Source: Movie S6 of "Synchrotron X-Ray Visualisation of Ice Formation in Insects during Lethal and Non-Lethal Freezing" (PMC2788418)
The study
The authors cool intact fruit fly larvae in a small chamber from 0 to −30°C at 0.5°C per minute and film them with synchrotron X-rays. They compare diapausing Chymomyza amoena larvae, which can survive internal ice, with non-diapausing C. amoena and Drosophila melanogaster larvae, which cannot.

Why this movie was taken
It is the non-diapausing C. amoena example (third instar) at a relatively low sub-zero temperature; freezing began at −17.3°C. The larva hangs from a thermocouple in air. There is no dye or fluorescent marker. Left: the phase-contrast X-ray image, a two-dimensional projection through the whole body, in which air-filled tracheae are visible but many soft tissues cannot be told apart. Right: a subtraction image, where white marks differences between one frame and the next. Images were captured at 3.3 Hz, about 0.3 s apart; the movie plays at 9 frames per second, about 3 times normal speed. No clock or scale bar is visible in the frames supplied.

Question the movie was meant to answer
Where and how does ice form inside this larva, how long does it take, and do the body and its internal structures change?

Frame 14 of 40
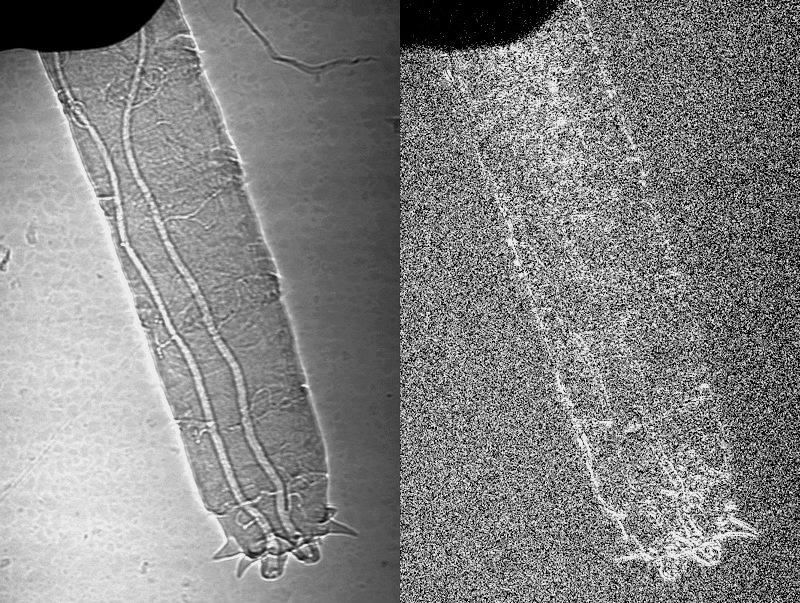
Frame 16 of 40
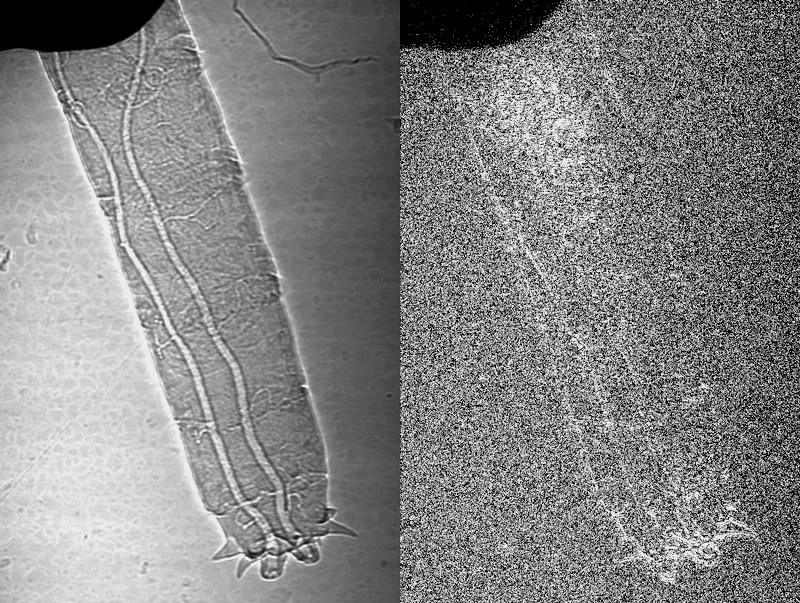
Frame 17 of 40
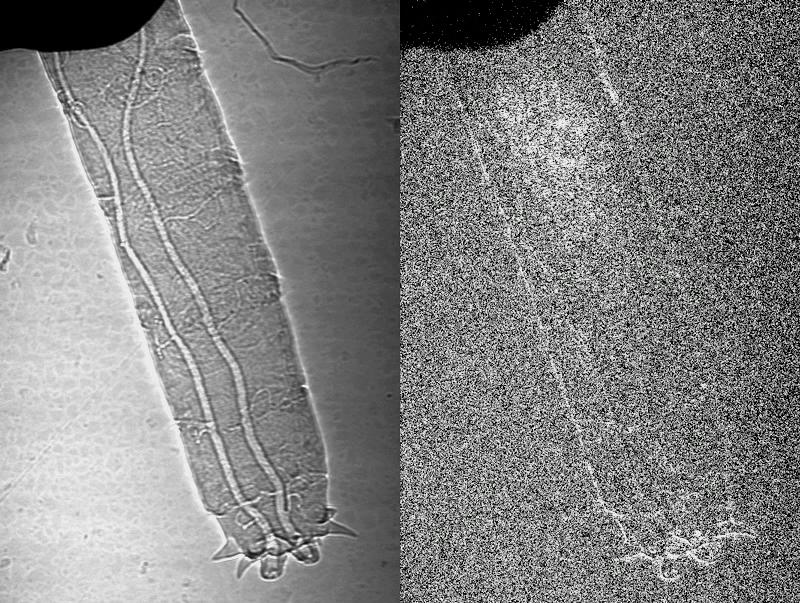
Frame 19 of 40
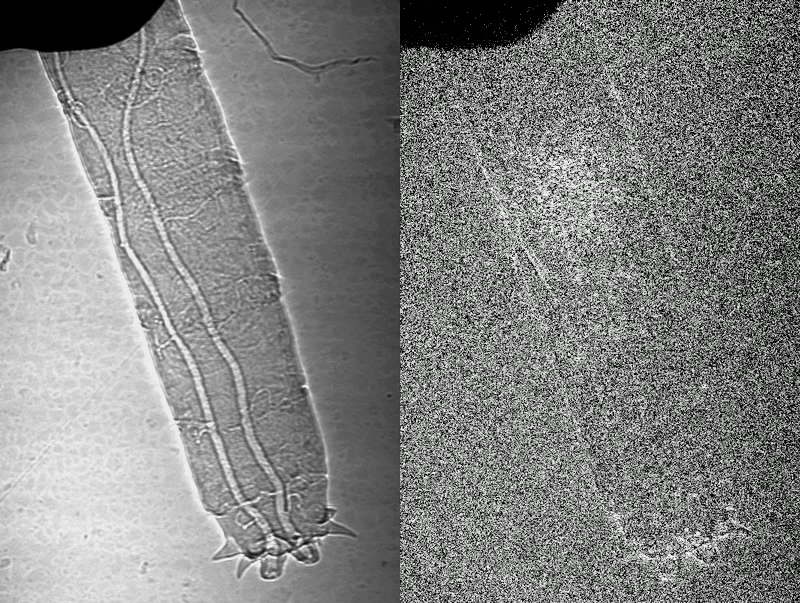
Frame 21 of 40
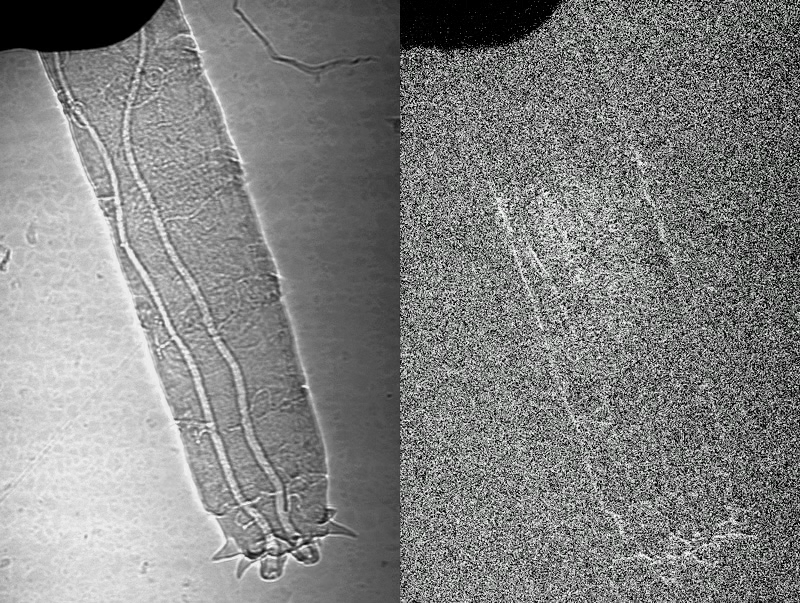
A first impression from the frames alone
The moving zone has a clear trailing edge, a diffuse leading edge, and dies before the hind body. Seen: tissue behind the patch goes quiet level by level, while the leading side fades gradually. The patch weakens after mid-body, and no comparable patch crosses the hind part. A simple invading front would be expected to have a sharper leading than trailing edge. Inference: the trailing edge is where crystal growth or reorganisation ends, possibly because heat drains into the thermocouple mount. The zone may fade because that heat sink loses influence with distance and air cooling takes over.

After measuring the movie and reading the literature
Freezing activity ends outward from the larva's mount
After a brief whole-body change at the start of freezing, visible change in the larva stops level by level moving away from the metal thermocouple that holds it, a pattern seen in 4 of 6 movies inspected and probably, though this is untested, because heat drains into the mount.

No movie separates heat drainage from spread out of a nucleation site at the same mount: none has an insulated mount, remote nucleation or temperature map. The cause below is therefore inferred.

What is seen: when this larva freezes at -17.3 C, change appears at every body level within one frame interval (frames 11-12). The body then falls quiet in order of distance from the thermocouple, almost linearly at 77 px/s (r=0.97), about 0.19 mm/s by the Fig. 4 scale bar. The moving patch is bounded behind by tissue that has stopped changing, as the first reader saw.

Two parts of the observation need correction. The diffuse leading edge is clear only in frames 18-20; later, leading and trailing widths are similar. And change does not die before the hind body: its subtraction signal stays slightly above noise, and after local registration the hind X-ray image keeps approaching its final state until about frames 29-33. What is lost is the bright patch and coarse grain.

The most useful comparison is Movie S7. That Drosophila larva is held mid-body, and its quiet zone spreads headward at 0.24 and tailward at 0.23 mm/s. Direction thus follows the mount, not anatomy, in the one larva measured on both sides. S5 and the warmer S4 also show movement away from the mount, S4 more slowly. The count is 4 of 6 movies inspected, 3 of 3 at low temperature. S2 and S3 showed no such zone on sparse sheets but were not measured; S1 was not opened.

The best explanation is two-stage freezing: ice first spreads and warms the body, and the remaining water freezes as heat leaves, soonest beside the metal. The speed is of the right order. Against it, the path is linear or accelerating rather than square-root, S4's speed depends on method (6 or 12 px/s), and the initial flash coincides with whole-body movement. A slow first ice front is unlikely because tissue ahead is already changing, though part of that signal is moving outlines.

The paper reports outward progress from nucleation with ice forming throughout, and invokes conduction at contacts to explain nucleation; it describes no completion edge and says front speed could not be measured. Droplets on cold plates recalesce, then solidify from the plate at order 0.1 mm/s. This is a new case of a known kind, useful mainly as a caution about mounting. Test: low-conductance mounts, remote nucleation, and thermocouples at both ends.

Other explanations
1. A second slow process or slow ice front spreading from nucleation at the thermocouple (15%). The mount is the usual nucleation point, so geometry, even S7's, does not separate this from heat drainage. Against a slow FIRST ice front: tissue ahead is already changing (S7 head side: mean signal ahead 53-100% of peak, though the far end falls to 28-37% in frames 11-15), and free ice growth at this supercooling is far faster (established knowledge). The signal ahead includes tracheal outlines and movement, so this is not decisive.
2. Passive motion or straightening relaxing from the fixed end (8% as sole cause). For: tail shifts grow with distance and persist longest (1.1 px at frame 17, 0.5 at frame 25, y=545). Against: shifts elsewhere are below 0.6 px from frame 19, interior residual persists after registration, and grain appears. It explains outlines and tail spines.
3. Grain coarsening or recrystallisation (5% as sole cause): patch and grain coincide; what stops it is undetermined.
4. Display scaling or compression (1-2% as sole cause): background normalisation and repeats speak against it; it does hide weak hind signal.
5. Anatomical head-to-tail order (below 1%): S7 moves both ways.

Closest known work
Nearest: PMC12289212 (opened at passages). Water droplet on a cold plate: recalescence about 40 ms, then a second-stage front from the substrate at order 0.1 mm/s, governed mainly by heat loss to the substrate. Same direction and speed scale; differs: inert droplet with measured temperatures. Left as new: the mount-centred end of visible change in larvae, not its physics.
PMC5024006 (opened at passages): conifer branches; ice spreads along the branch in about 20 s (16 mm/s), then a plateau of about 15 min before cooling. Same separation of spread and heat dissipation; plant, no mount-driven edge.
PMC6802181 (opened at passages): X-ray phase-contrast of freezing grape buds, centre outward over minutes, cites the source paper; freezing read from tissue movement; no heat-sink edge in the passages read.
PMC10853539 and PMC6914373 (listings only): staged droplet freezing; two freezing events in potato leaf.

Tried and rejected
Double-sigmoid edge fit: unstable. Square-root (ideal Stefan) trajectory: worse than a line, counts against a simple conduction front. General leading/trailing asymmetry: holds only early. Fading before the hind body as absence of change: not supported by registered residuals. S4 centroid speed (6 px/s) is pulled by distal residual signal, so the ridge was read by eye, which is weaker. S5 frame 5 had no usable background, and its stub beyond the mount was too noisy to test the second direction. Searches for an insect heat-sink completion front found none; five searches cannot prove absence.

